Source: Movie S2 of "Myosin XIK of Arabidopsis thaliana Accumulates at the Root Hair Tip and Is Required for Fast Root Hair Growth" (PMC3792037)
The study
The authors use live-cell fluorescence microscopy of Arabidopsis thaliana seedlings to ask what myosin XIK does in root hairs, which are long tubular cells that grow at the tip. They compare wild type (Col-0) with xik-3, a T-DNA insertion knockout of the XIK gene.

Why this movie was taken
It is part of the comparison of the actin cytoskeleton in the two genotypes. Growing root hairs express YFP-FABD2, an actin marker shown in greyscale. It labels the long filaments and cables along the shank of the hair but not the fine filaments behind the growing tip. Four root hairs are stacked as horizontal strips: the upper two are Col-0, the lower two are xik. Images are wide-field epifluorescence, taken at 1 s intervals and played at 10 frames per second (10 times accelerated). The file has 60 frames; no clock or scale bar is visible, and the tip direction is not labelled.

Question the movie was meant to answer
How are actin filaments arranged in root hairs of each genotype, and how, if at all, does that arrangement change over time?

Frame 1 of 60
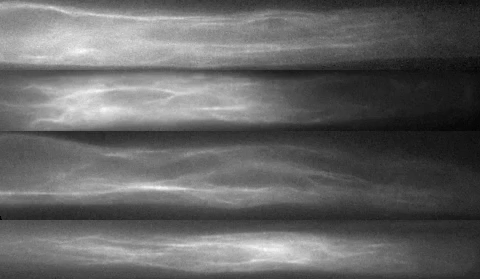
Each root hair is a single tubular cell that extends only at its tip, and its shank carries actin cables that serve as tracks for transport. From other work, these bundles lie mostly lengthwise in the cortical cytoplasm and in strands crossing the vacuole; class XI myosins such as XIK walk along them, pulling organelles and driving the streaming that helps supply the tip with wall material. The tracks themselves are not fixed: filaments grow, are severed, bundle and slide, and motor pulling or the flow it creates could help move them. Comparing Col-0 with xik-3 asks whether losing this one motor alters the cables' layout or their restlessness; related myosins remain in the mutant.

At the start, YFP-FABD2 shows mainly lengthwise cables in all four hairs, so XIK is not required to build or broadly align them. In the first Col-0 hair a long cable follows one flank; in the second, a curved bundle splits into two branches. The first xik hair has a strong cable along one side and finer arcs bowing across the shank, while bundles in the other converge and separate. Out-of-focus haze hides finer filaments, and one frame cannot reveal turnover or movement.

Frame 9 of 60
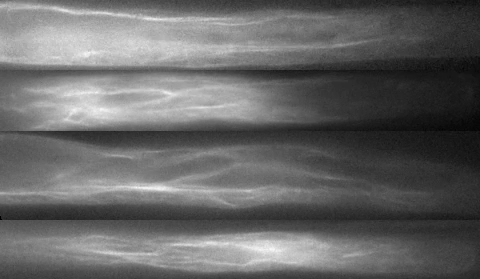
Over these 8 s the thick cables act as a scaffold while thinner bundles attached to them rearrange, and this happens in both genotypes. In the first Col-0 hair most of the flank cable holds its course, but its far part runs as two near-parallel strands whose outward bow flattens. An oblique bundle on the opposite side becomes distinct and lines up with a lengthwise cable by the end. In the second, the fork persists, but bundles near it tilt and a small loop forms close to the flank, suggesting that slack filaments are being bent or pushed.

The first xik hair keeps its strong cable and the faint side bundle that already rose obliquely from it, while a neighbouring bundle sharpens into a kink. In the other mutant hair, bundles that were only loosely grouped draw together into a sharp crossing within about 4 s, which then stretches into a long fork. XIK is therefore not needed for all cable movement or for rapid joining of bundles; remaining myosins, streaming or filament turnover probably contribute. Bundles drifting into focus could mimic new assembly, and this interval is too short to rank the genotypes by speed.

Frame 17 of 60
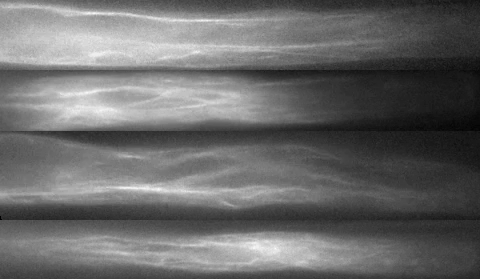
Bundles in the Col-0 shank are now changing partners as well as bending. In the second Col-0 hair, the two branches stay joined at a sharp fork for about 4 s, then the junction loosens: the upper branch bows toward the flank and the lower one becomes a separate oblique strand, while two strands beyond it close into a new, shallower junction. This looks like unzipping and re-joining of bundled filaments, perhaps pulled by myosins, though severing or a shift in depth could contribute. The small loop nearby opens into a short spur within seconds and then fades, so it was short-lived. In the first Col-0 hair, the two strands in the far part of the flank cable draw together, and a thin oblique bundle appears along the opposite flank, by assembly or by moving into focus.

In the first xik hair, the main cable, the kink and a short bundle near the opposite flank all persist, while the oblique side bundle blurs. In the other mutant hair the fork comes apart into near-parallel strands with an actin-poor gap opening between them, and a short cross-piece appears beside it. The first mutant hair is thus the steadiest of the four, but the second exchanges bundle partners on a similar timescale to Col-0.

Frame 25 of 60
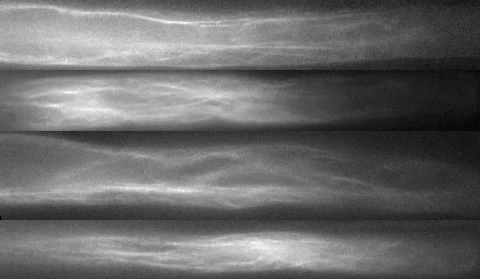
The Col-0 network is separating and rejoining its bundles within seconds, while the xik network changes more gradually. In the second Col-0 hair, the oblique strand bordering an actin-poor gap loses its sharp link to the upper bundle within about 3 s. A small hook briefly forms near the flank and disappears, then two strands farther along converge into a new crossing. Sliding and re-bundling would explain this, with myosin pulling or streaming as possible drivers; severing or a change in depth could also remove the old link. In the first Col-0 hair, the flank cable persists but part of it separates into two near-parallel strands, so even the stable scaffold can loosen.

In the first xik hair, the short flank bundle blends into a longer, wavy path toward the kinked arch, while the arch and main cable remain recognizable. The other mutant hair only shifts modestly. This strengthens the hint of slower remodelling without XIK, but the mutant actin is not frozen.

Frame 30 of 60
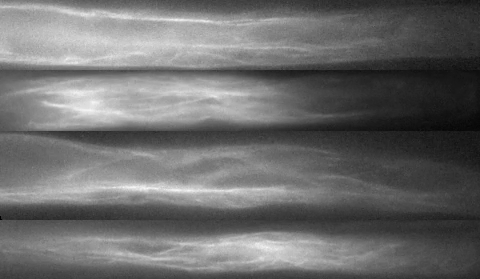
Bundles in both genotypes now make and lose links within seconds. In the second Col-0 hair, the new crossing lasts only about 3 s: its oblique upper bundle flattens toward the long axis and the junction blurs. Meanwhile a thin strand becomes visible along the opposite flank, reaching into the dimmer shank. It appears along much of its length within a second or two, so sliding or movement into focus is more likely than filament growth alone. In the first Col-0 hair, the split in the flank cable starts to close from one end, the fork shifting by nearly half a hair width along the cable. A small kink nearer the other end also appears, shifts slightly and softens, perhaps a brief buckle under motor or streaming forces.

In the first xik hair, the oblique side bundle that had blurred sharpens again on nearly its old course, so its earlier fading was probably a depth change, not disassembly. The main cable and arch persist. In the other xik hair, an oblique strand bridges the actin-poor gap within about 1 s and links the bundles on its two sides for the rest of the interval. Such a link can therefore appear quickly without XIK, by sliding, peeling from a neighbour or coming into focus.

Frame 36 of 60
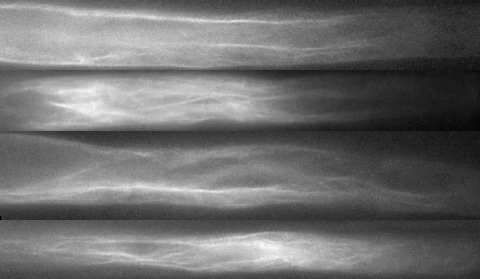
The first Col-0 hair is now re-joining its main cable. The two strands that had parted close progressively, so the fork between them runs along the flank toward the dimmer, probably tipward, end by about one hair width in 5 s and then disappears. This resembles zippering: in plant cells, crosslinking proteins are known to bundle filaments by a catch-and-zipper mechanism (PMC3426786), although sliding of the strands would look similar. On the opposite flank, a thin oblique bundle loses its longer, arched course. Beside its remaining short segment, a compact actin focus appears within about 2 s, briefly looks star-shaped, then dims. Filaments drawn together or buckled into a small tangle could produce this, as could a bundle turning steeply through the focal plane.

In the second Col-0 hair, the thin strand reaching into the dimmer shank fades after only a few seconds, while a straight oblique strand sharpens and persists, so Col-0 bundles are not all equally transient.

In the first xik hair, the main cable and oblique side bundle persist, but the arch softens and a wavy strand farther along blurs. In the other, the strand bridging the gap splits and loses its hold on the lower bundle over about 5 s, so this link too is temporary.

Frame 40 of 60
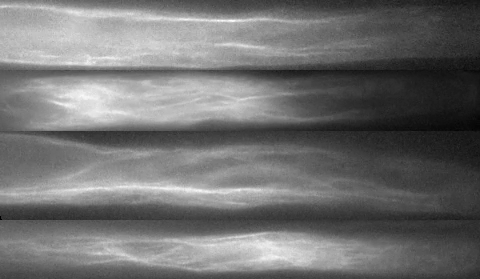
Bundles in both genotypes are meeting at new angles, and the second xik hair again takes a clear part. In the second Col-0 hair, the oblique strand that had looked stable gains a partner: within 1–2 s a strand descending from its crest meets another rising toward the dimmer shank, and their crossing lasts to the end of the interval. A thin strand also sharpens along the flank there. Sliding and re-bundling fit this speed, although overlap at different depths could also look like a junction.

In the first Col-0 hair, the central lengthwise bundle loses definition along one part while the rest stays sharp. The actin focus noted earlier has spread and shrunk to a faint spot as its attached segment swings nearly parallel to the flank. The re-joined flank cable takes on a shallow wave.

In the second xik hair, strands beside the gap re-form over about 3 s into a clear V, so local remodelling without XIK can approach Col-0 speed. The first xik hair keeps its main cable and side bundle, while its wavy strand blurs.

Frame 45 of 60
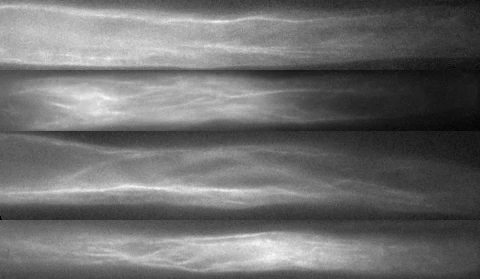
The actin junctions formed a few seconds ago are already being undone in both genotypes, while the thickest cables hold. In the second Col-0 hair, the descending strand fades over about 3–4 s, and its partner now forms a smoother path toward the dimmer shank. The flank strand there also weakens, while a thin oblique strand extends from the edge of the actin-rich patch within about a second, too quickly to assume growth rather than sliding or a focus change.

In the first Col-0 hair, the compact actin focus loses its outline by 2–3 s, which favours a transient tangle or bundle seen end-on over a lasting structure. The central bundle dims into fainter, near-parallel strands, and the flank cable bends slightly, perhaps under motor or streaming forces.

In the second xik hair, the V loses its clean outline as short oblique branches sharpen near the flank, so junctions can turn over in seconds without XIK. The first xik hair keeps its main cable and arches, with only a slight bend.

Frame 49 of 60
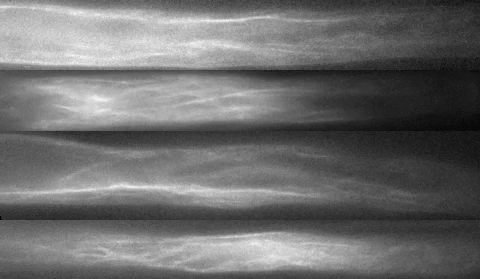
Col-0 bundles keep making and losing links around lasting cables. In the second Col-0 hair, the thin strand leaving the actin-rich patch extends into a smooth curve joining the patch to a bundle near the flank. The link is clearest for about 2 s, then its middle blurs within another second, while the straighter oblique strand toward the dimmer shank persists. This fits sliding and brief bundling, probably under motor or streaming forces, though severing or a depth change could also end it.

In the first Col-0 hair, the central bundle bows into a low wave, a short lengthwise segment beside it comes and goes, and an oblique strand near the flank becomes distinct. The flank cable keeps its place, but its shallow crest moves about a quarter of a hair width along it toward the dimmer end, so even this cable is being pulled or pushed lengthwise, or is following something moving beneath it.

In the second xik hair, strands beside the gap bend into a small hook as the gap's outline softens, so local bending continues without XIK. The first xik hair retains its main cable and side bundle, with only modest blurring of the arches. The contrast thus remains one of degree and varies between the two mutant hairs.

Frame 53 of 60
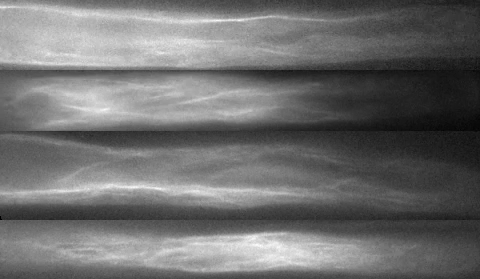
Col-0 bundles continue to straighten, split and merge around lasting cables, and both xik hairs also remodel locally. In the second Col-0 hair, the curved link from the actin-rich patch is replaced near the flank by a straighter, lengthwise bundle that is sharp for about 2 s and then blurs. The link may have been pulled taut or slid into a neighbour, though a depth change is possible. Within the patch, two bright foci give way to one tapering strand, as if bundles had merged. The oblique strand beyond them stays put, so nearby bundles differ greatly in stability. In the first Col-0 hair, the central wave flattens into short lengthwise pieces while the flank cable holds.

In the first xik hair, a small peaked branch sharpens beside the main cable over about 2–3 s, and that cable ripples slightly; its side bundle persists. In the second, the hook dissolves into near-parallel strands and the neighbouring bundles form a rounder arch. Forces that bend actin on this timescale therefore remain without XIK, probably from other myosins or streaming.

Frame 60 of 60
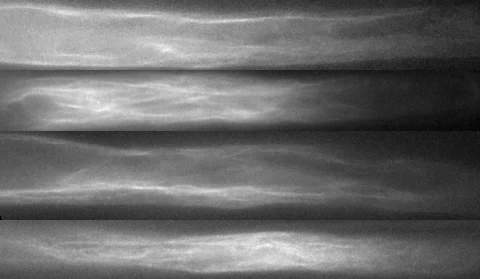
The Col-0 network is re-sorting its bundles to the last second. In the second Col-0 hair, the straight oblique strand that had outlasted its neighbours loses its sharp outline within about 4 s, and several shallow, crossing strands take its place, so its stability was only temporary. The tapering strand in the actin-rich patch persists and gains a rising branch, probably by sliding and re-bundling, though overlap in depth could mimic a junction. At the end of this hair away from the dimmer shank, a bundle arches over a rounded actin-poor space, perhaps a vacuole lobe or a large organelle; neither is labelled. In the first Col-0 hair, a compact actin focus forms in the central shank within about 4 s, perhaps another transient tangle, while the flank cable's slight crest smooths out.

In the first xik hair, the peaked branch fades and the main cable settles, its course largely unchanged; the side bundle dims. In the second, the rounded arch opens into longer, near-parallel strands.

Over the minute, both genotypes keep lengthwise cables and both remodel. After any 5 s, each Col-0 hair has on average lost more of its actin pattern than either xik hair, which fits a contribution of XIK to actin dynamics. But the first Col-0 and second xik hairs lie close together, and four hairs, partly blurred by depth, cannot establish the cause.

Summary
A root hair's actin cables serve as tracks for myosin-driven transport, while the tracks themselves are continually rebuilt. YFP-FABD2 shows mainly lengthwise cables in all four hairs from 0 to 59 s, with thick cables forming a lasting scaffold and thinner bundles rearranging around them. In the second Col-0 hair, a fork persists at 8 s and loosens by 16 s. A new crossing forms by 24 s and blurs by 29 s, another forms at 39 s and is lost by 44 s, and a curved link appears by 48 s and is replaced by 52 s. The first Col-0 hair keeps its flank cable, but part of it splits at about 22 s and closes again by 35 s, the fork running along the cable, and a shallow crest later moves the same way. The first xik hair keeps its main cable throughout, with gradual changes in its arches. The second xik hair forms a crossing by 3–5 s that comes apart by about 13 s, gains a strand bridging a gap from 25 to about 31 s, and forms a V at 39 s, a hook at 48 s and a rounder arch at 52 s. Sliding, zippering and re-bundling, probably driven by myosins, streaming and crosslinkers, could explain most of these changes; severing and depth changes could contribute.

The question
The movie answers this partly. Arrangement is the clearer part: both genotypes carry mainly lengthwise cables with oblique branches, visible in frames 1 and 60, so XIK is not needed for broad alignment. Change over time is also clear in both: Col-0 bundles separate and rejoin within seconds (frames 14–36 and 37–49), and so do bundles in the second xik hair (frames 4–13 and 26–53). A genotype difference is suggested. The correlation between actin patterns 5 s apart averages 0.70 and 0.57 in the Col-0 hairs and 0.85 and 0.79 in the xik hairs, so both Col-0 hairs change faster. However, the first Col-0 and second xik hairs are close (0.67 and 0.71 when more of the flanks is left out), and over 40 s these two have changed to a similar degree. Work on other plant cells points the same way: losing myosin XI function is reported to reduce severing and increase bundling, and myosin XI to cause filament buckling (reviewed in PMC13280191). Two hairs per genotype, wide-field haze and possible focus changes prevent a firm conclusion, and fine subapical filaments are unlabelled.

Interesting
1. The split in the first Col-0 flank cable closes progressively, its fork moving more than one hair width between 25 and 35 s. Zippering by crosslinkers or lengthwise sliding could do this. I am confident of the movement, not its cause, nor that it is tipward. Imaging villin mutants, or photobleached marks on cables, would separate the two.

2. Compact actin foci form in the first Col-0 hair near 34 s and again, elsewhere, by 59 s. They could be transient tangles or buckled bundles, or bundles turning through the focal plane. Confidence is low; fast confocal stacks with an organelle marker would test this.

3. The two xik hairs differ: the second remodels locally within seconds, the first mostly gradually. Remaining myosins, streaming or growth stage may set this. Confidence that it is biological is moderate to low. Measuring actin change against growth and streaming in many hairs, and in multiple-myosin mutants, would help.

